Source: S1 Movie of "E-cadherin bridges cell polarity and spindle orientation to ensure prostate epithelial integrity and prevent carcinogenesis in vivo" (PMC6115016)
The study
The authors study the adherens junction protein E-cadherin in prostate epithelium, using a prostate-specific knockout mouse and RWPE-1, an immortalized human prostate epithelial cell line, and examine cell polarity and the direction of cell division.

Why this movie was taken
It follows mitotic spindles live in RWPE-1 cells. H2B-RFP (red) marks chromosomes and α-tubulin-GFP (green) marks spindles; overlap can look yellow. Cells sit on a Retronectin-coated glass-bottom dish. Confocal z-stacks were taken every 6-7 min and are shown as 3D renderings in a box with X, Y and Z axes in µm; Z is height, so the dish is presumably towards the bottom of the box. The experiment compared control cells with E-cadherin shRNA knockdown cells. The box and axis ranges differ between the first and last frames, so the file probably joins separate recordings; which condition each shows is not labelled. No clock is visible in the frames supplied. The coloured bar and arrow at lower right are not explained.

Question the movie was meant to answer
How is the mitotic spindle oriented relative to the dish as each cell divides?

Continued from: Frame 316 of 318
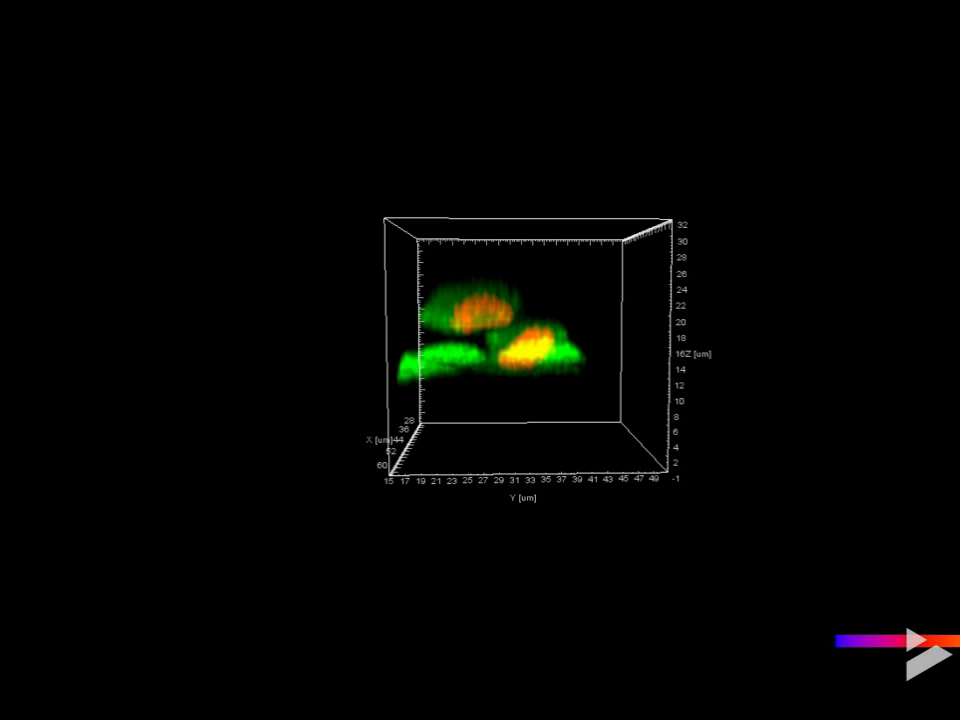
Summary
A dividing RWPE-1 cell rounds up, aligns its chromosomes and separates them along the spindle axis, which sets where the daughters lie. In other epithelia, LGN, NuMA and dynein pull on astral microtubules, and E-cadherin recruits LGN to contacts (PMC5216124). Each held image is one z-stack, and the marker over the coloured bar advances evenly per stack while it can be followed, so times are counted as 6-7 min per stack.

After a "Horizontal Cell Division" card, a cell showed an upright H2B plate (frame 77), anaphase four stacks later (frame 90) and side-by-side daughters (frame 95). The presumed daughters flattened and returned to interphase by frame 120. Through frame 157 they stayed apart while neighbouring cells moved in and out.

After a "Tilted Cell Division" card (frame 160), another cell had condensed chromosomes at frame 236 and a leaning, probable plate at frame 269. The lean then reversed, and by frame 304 one chromatid set lay above the other. By frame 316 cytokinesis had left the daughters at different heights.

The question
The movie shows two outcomes. In the first cell, the upright plate and sideways separation indicate a spindle nearly parallel to the dish, as its card says. In the second, the chromatid sets separated along an axis about 35-40° from the dish (frame 304), and after a brief steepening to about 53° it returned to about 36° (frame 316), so the division was tilted, as its card says.

Spindle axes are inferred from H2B, because tubulin never showed two clear poles. Perspective makes the distances minimum values, and separation in depth would make the true tilt shallower. The cards name outcomes, not conditions, and each outcome has one example, so the movie cannot show that E-cadherin knockdown causes tilting.

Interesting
1. The tilted cell's plate swung from about 15° one way to 15° the other in 24-28 min before anaphase (frames 274-297), whereas the first cell's plate stayed within about 5° of vertical. Its spindle may have been poorly anchored. Wandering alone is not proof of a defect: in normal fly wing epithelium, spindle angles vary until anaphase (PMC4958339). Confidence in the reversal is moderate, since rotation in depth could contribute. Faster imaging with labelled centrosomes and NuMA, plus E-cadherin re-expression, would test this.

2. The tilted cell took 72-84 min from its first condensed view to anaphase, against 24-28 min for the planar cell, which was already near metaphase when first seen. In HeLa cells, losing the microtubule-associated protein palladin both tilts spindles and lengthens metaphase (PMC5603589), so tilt and delay may share a cause, such as weak astral microtubules; light damage is another possibility. Confidence is high for the interval, low for the cause. Timing from nuclear envelope breakdown in many cells would test this.

3. The upper daughter came to lie over a tubulin-rich process, probably a neighbour's (frames 304-316). That process might block settling or bias the spindle, but the overlap could be only projection, so confidence is low. Optical sections with a membrane marker, and isolated cells for comparison, would help.

4. The presumed planar daughters drifted apart, and a tubulin-rich cell repeatedly approached and left one of them without a visibly lasting contact (frames 120-157). Junctions may be weak, or sparse cells may simply migrate. Confidence is moderate for the movements and low for the cause. Imaging tagged E-cadherin at matched densities would separate these.

